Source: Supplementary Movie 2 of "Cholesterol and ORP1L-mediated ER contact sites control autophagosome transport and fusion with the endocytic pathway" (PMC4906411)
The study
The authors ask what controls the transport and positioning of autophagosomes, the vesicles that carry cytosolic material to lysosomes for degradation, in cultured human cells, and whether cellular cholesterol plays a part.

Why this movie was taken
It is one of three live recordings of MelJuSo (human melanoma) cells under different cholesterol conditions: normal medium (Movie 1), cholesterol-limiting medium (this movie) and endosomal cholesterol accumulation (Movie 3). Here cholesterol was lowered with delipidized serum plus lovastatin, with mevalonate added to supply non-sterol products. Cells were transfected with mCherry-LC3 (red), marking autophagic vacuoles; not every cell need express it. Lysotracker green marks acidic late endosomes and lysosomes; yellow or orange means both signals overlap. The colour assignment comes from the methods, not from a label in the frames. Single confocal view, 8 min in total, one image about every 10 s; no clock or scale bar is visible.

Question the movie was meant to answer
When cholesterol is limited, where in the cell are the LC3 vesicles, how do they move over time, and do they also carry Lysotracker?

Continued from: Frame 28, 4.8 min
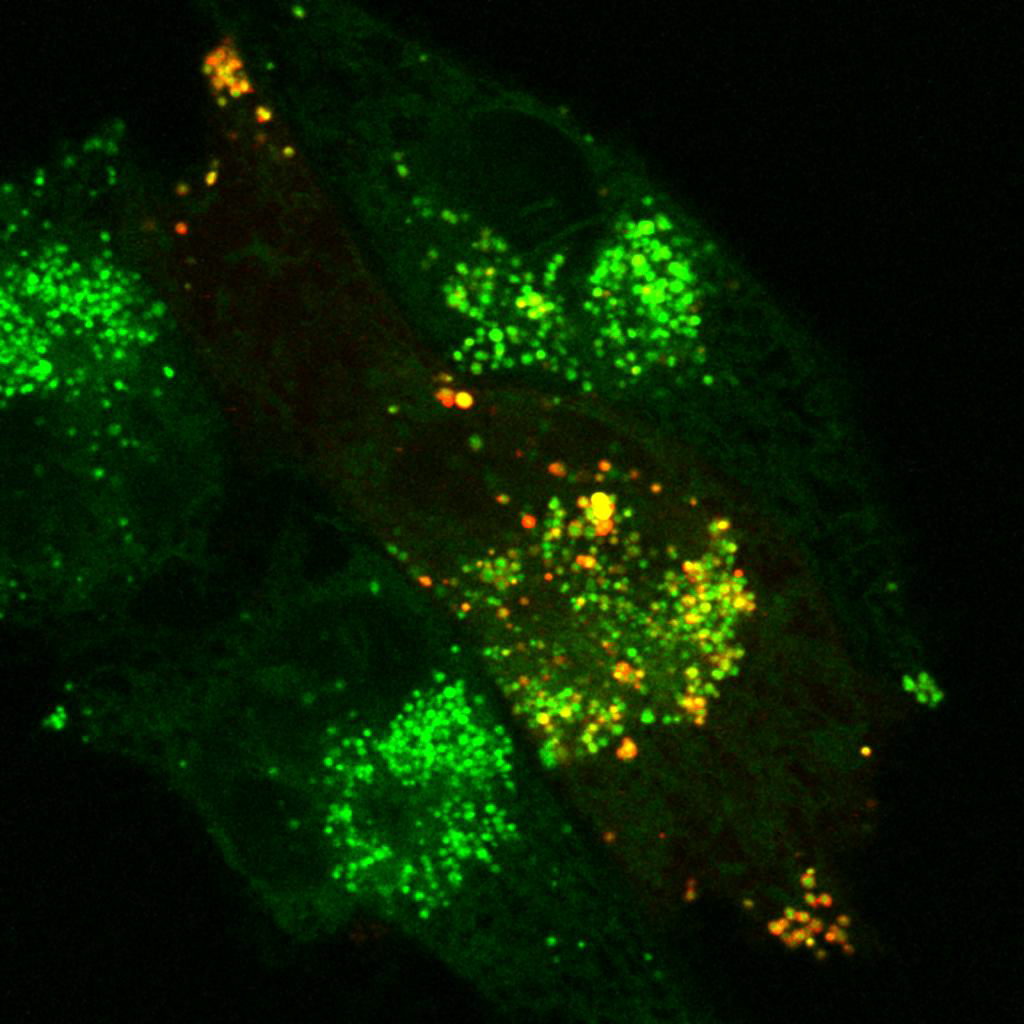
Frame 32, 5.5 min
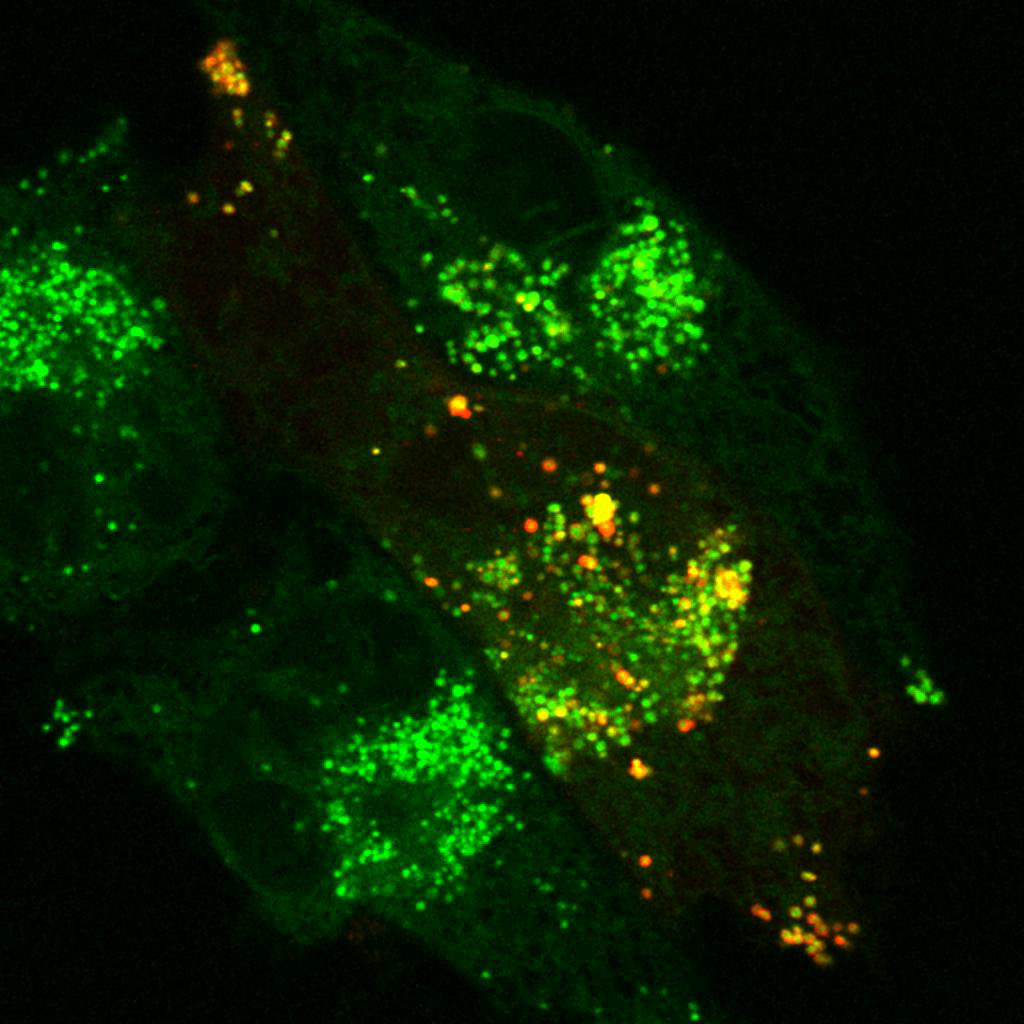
The cell loosens its peripheral vacuole groups again. In the broad protrusion, the corner cluster sends vacuoles into a short string toward the cell body from about 5.2 min, and the string spreads by 5.5 min. The gathering I called finished was therefore temporary. Vacuoles also scatter behind the long arm's tip, but its packed core stays. An unlabelled neighbour's compact tip lysosomes spread too, so such exchange does not require mCherry-LC3. Brief dynein pulls against an outward bias could explain this.

The large vacuole in the arm, steady until now, shrinks in the image at 5.0 min and is gone by 5.2 min, leaving the LC3-rich bodies that had touched it. It probably moved out of the focal plane, although collapse or fusion cannot be excluded; a smaller vacuole with both markers lies against those bodies by 5.5 min.

Outward traffic continues: one LC3-rich vacuole creeps along the cell's side toward the protrusion, and the packet that reached the central margin at 3.2 min edges slightly out by 5.5 min. Slow, short steps suggest opposing motors or weak track engagement.

On the central population's outer side, vacuoles with both markers draw into a brighter clump by 5.3 min. This could be tethering before fusion, simple crowding or a focus shift; no merger is resolved. Most other central vacuoles only jostle.

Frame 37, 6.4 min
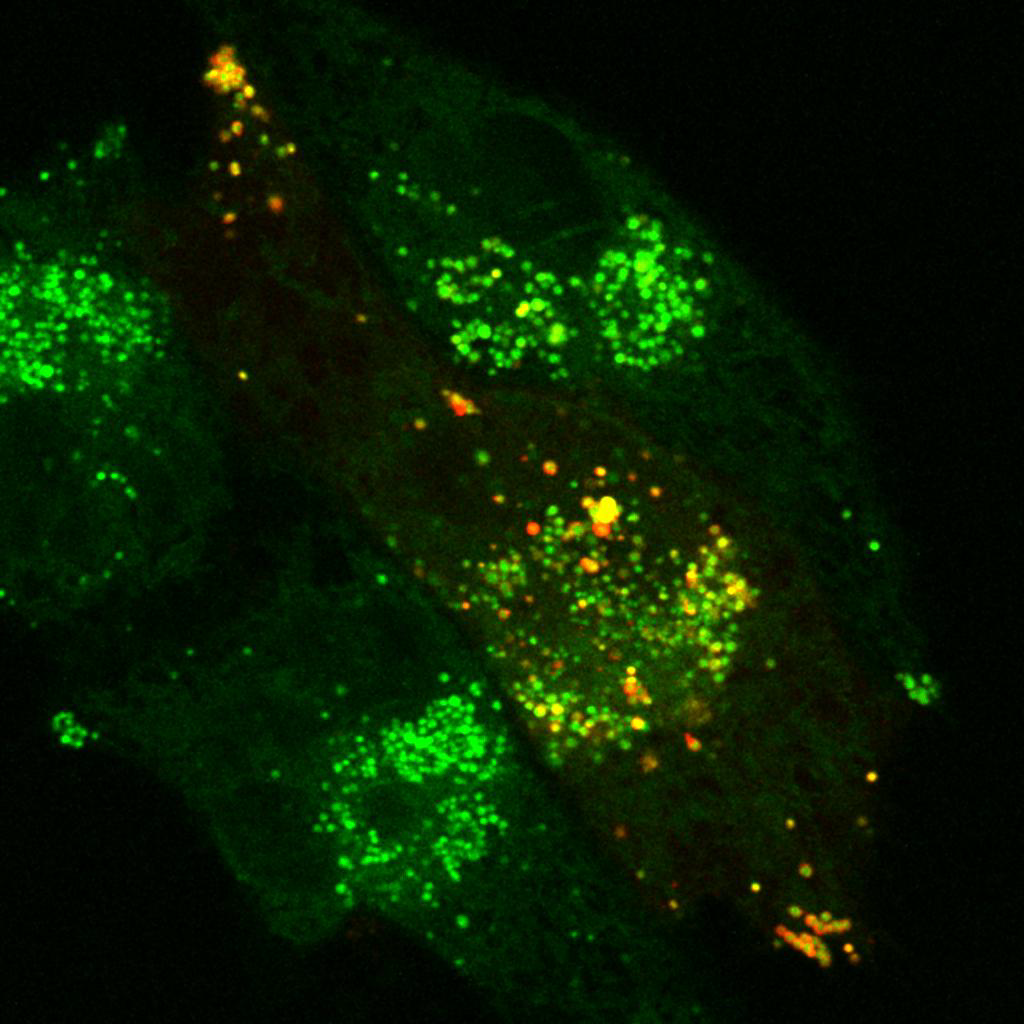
The cell pulls its broad-protrusion vacuoles back to the corner, reversing the loosening seen at 5.5 min. The inward string shortens from about 5.7 min, the group is compact by 6.0-6.2 min, and by 6.4 min many vacuoles lie in short, nearly parallel rows. Bundled microtubules could impose that alignment, but they are not labelled. A few vacuoles remain behind, so capture is incomplete. The long arm does the opposite: more vacuoles trail behind its tip while the packed core persists. The two ends therefore seem to cycle independently, which suggests local motor balance rather than one cell-wide signal.

A sizeable LC3 vacuole also moves outward through the long arm: it is a blur at 6.2 min and sharpens nearer the tip by 6.4 min. It may be the large vacuole that left focus at 5.2 min, carried by kinesin in another plane, but the gap of about a minute leaves identity unproven. The LC3-rich cluster that vacuole left behind elongates while its parts stay together.

The LC3-rich vacuole I described as creeping outward probably steps back inward until 6.0 min, then pauses, again showing that inward transport survives. The bright central clump loosens by 6.0-6.2 min, favouring crowding or a focus shift over fusion. One unlabelled neighbour also regathers its tip lysosomes.

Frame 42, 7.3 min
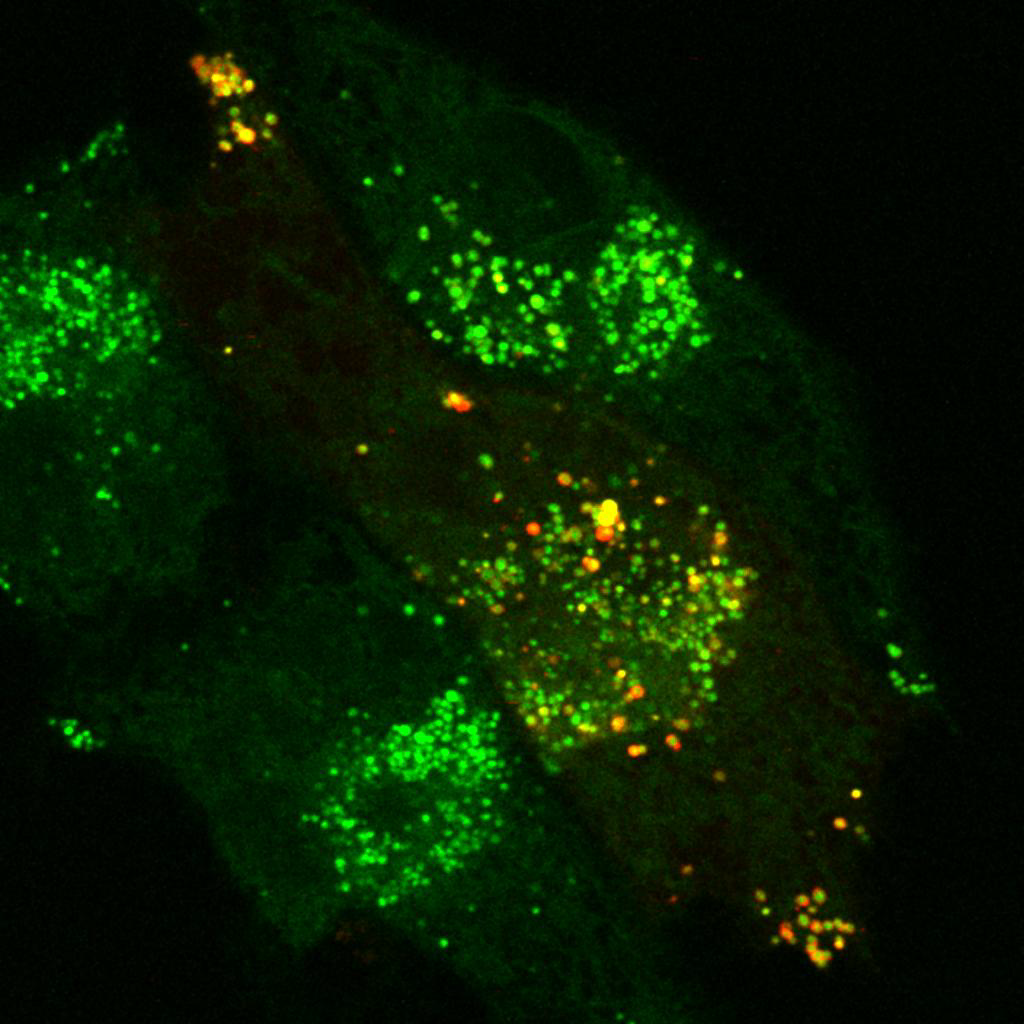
The cell now draws the long arm's trailing vacuoles back toward its tip while the broad protrusion's group loosens, so the two ends again switch independently. In the long arm, the string shortens from 6.6 min. The large vacuole that appeared at 6.4 min, now carrying both markers strongly, moves outward in steps until about 6.9 min and stops among them; by 7.1-7.3 min they form a second cluster just behind the packed core. That suggests net outward transport with recapture at the periphery. The broad protrusion's rows break up by 6.6 min without its vacuoles leaving the corner; such brief alignment is weak evidence for the bundled microtubules I suggested.

The LC3-rich vacuole on the cell's side, paused since 6.0 min, runs outward toward this protrusion at 6.6-6.8 min, then slows. One vacuole thus reverses more than once, fitting alternating dynein and kinesin pulls. The packet parked at the central margin blurs and leaves focus by 6.8 min, while other vacuoles shift along that margin without leaving it. The elongated LC3-rich cluster in the arm shortens again, its parts still together, so no separation occurred. One neighbour's tip lysosomes also spread along its edge, while central LC3-dominant vacuoles still gain no obvious Lysotracker.

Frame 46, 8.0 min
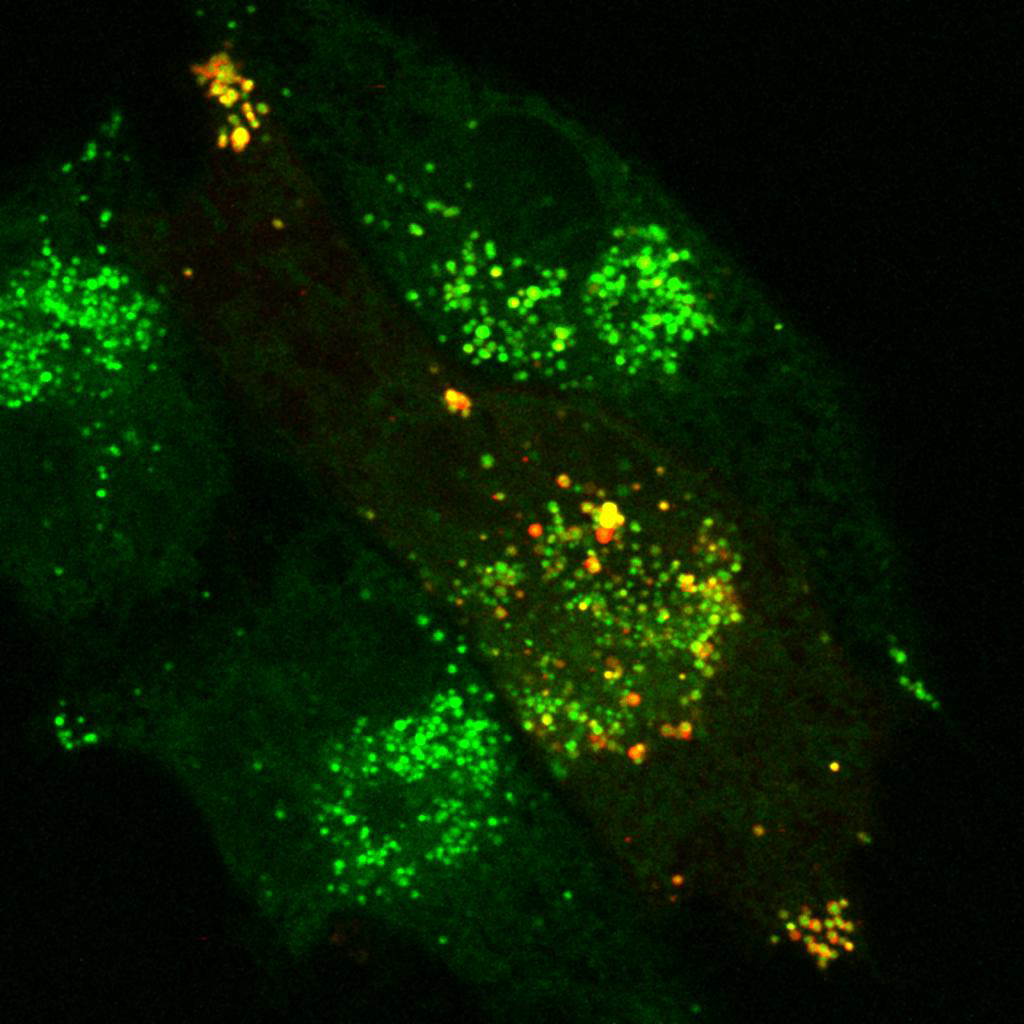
The cell ends the recording with its tips still loaded: the broad protrusion's loose group draws back together at the corner by 7.8-8.0 min, while vacuoles partly bridge the gap between the long arm's packed core and its second cluster. In the arm, a vacuole with both markers runs toward the tip, mostly at 7.5-7.6 min, then stalls well short of it, probably a kinesin run ending in a pause. Beside the broad protrusion, another steps inward at 7.6-7.8 min and stops, so some inward transport persists.

Central LC3-dominant vacuoles still gain no clear Lysotracker, and the arm's composite body changes shape without separating. A neighbour's tip lysosomes line up along its narrow edge.

Across eight minutes, LC3 vacuoles, many also carrying Lysotracker, shuttle locally and are repeatedly recaptured at the tips. That fits weakened dynein pulling under low cholesterol, as ORP1L predicts, but neither is visible here, and attributing the bias to cholesterol requires the other two movies.

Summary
In this cholesterol-limited cell, LC3 vacuoles are held mainly in two pools, one central and probably beside the nucleus, one at the protrusion tips, with local shuttling around each. In other work, dynein pulls such vesicles inward and kinesins outward, and low cholesterol favours ORP1L contact with the ER at the expense of dynein recruitment [PMC11282085]. At 0 min the tips were already loaded. The long arm kept its packed core throughout, while vacuoles trailed inward and partly returned (for example 4.1-4.6 and 6.6-7.3 min). The broad protrusion began with vacuoles at two corners. One corner released a packet that crossed to the central margin (2.0-3.2 min); most of the rest spread along the edge from about 3.0 min and gathered at the other corner by 4.4-4.6 min. That group loosened by 5.5 min, regrouped by 6.0-6.4 min, and was compact again at 8.0 min. A large vacuole left focus near the arm's base at 5.2 min, and a similar one ran to the arm's tip region at 6.2-6.9 min, possibly the same one. Most central vacuoles only jostled. This pattern suggests outward bias with repeated recapture, not permanent anchoring or loss of inward transport. Motors, microtubules and ORP1L were not visible.

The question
The movie answers partly. LC3 vacuoles sit at the protrusion tips and in a substantial central population, with few between (0.0, 4.1 and 8.0 min). They move by jostling, short bidirectional steps and occasional runs, such as inward at 0.5-0.9 and 2.5-3.2 min and outward at 3.6-3.7, 6.2-6.9 and 7.5-7.6 min. Peripheral groups loosen and reform, and only one packet was followed back to the central margin. Most tip vacuoles carry Lysotracker, with no clear loss over eight minutes, suggesting acidic amphisomes or autolysosomes; several central ones remain LC3-dominant. In the companion movies of normal and cholesterol-loaded cells, most LC3 vacuoles lie in a compact cluster on one side of the nucleus, without comparable loaded tips. That supports the cholesterol link, but those views are closer and crop parts of the cells. One LC3-expressing cell, imaged about every 10 s in one plane, cannot prove it.

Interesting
1. About nine in ten vesicles at this cell's tips carry LC3, against about six in ten centrally. LC3-bearing compartments may be preferentially sent or held outward, perhaps through LC3-binding kinesin adaptors. In HEK293T cells and astrocytes, acidic autophagosomes and autolysosomes also moved preferentially outward [PMC8732932], so maturation, not only low cholesterol, could contribute. Confidence is moderate; mCherry-LC3 expression could matter, and unlabelled neighbours also have peripheral lysosomes. Test with endogenous LC3 and LAMP1 staining, then adaptor depletion, in each cholesterol condition.

2. One broad-protrusion corner is largely abandoned while the other gains vacuoles (2.1-4.4 min), and the LC3 signal gained at one roughly matches that lost from the other at 3.0-4.1 min. The redistribution is clear; its cause is not. Microtubule plus ends may have shifted, or the cell edge may have remodelled. Test by imaging EB3 and a membrane marker, with low-dose nocodazole.

3. LC3-dominant vacuoles remain beside Lysotracker-bearing partners without resolved fusion, and some extend thin LC3 threads (1.2-1.4 and 2.0 min). This could mean slow maturation and membrane tubulation; confidence is low given the resolution and sampling. Test with faster volumetric imaging, tandem mCherry-GFP-LC3, and syntaxin 17 or HOPS perturbation.

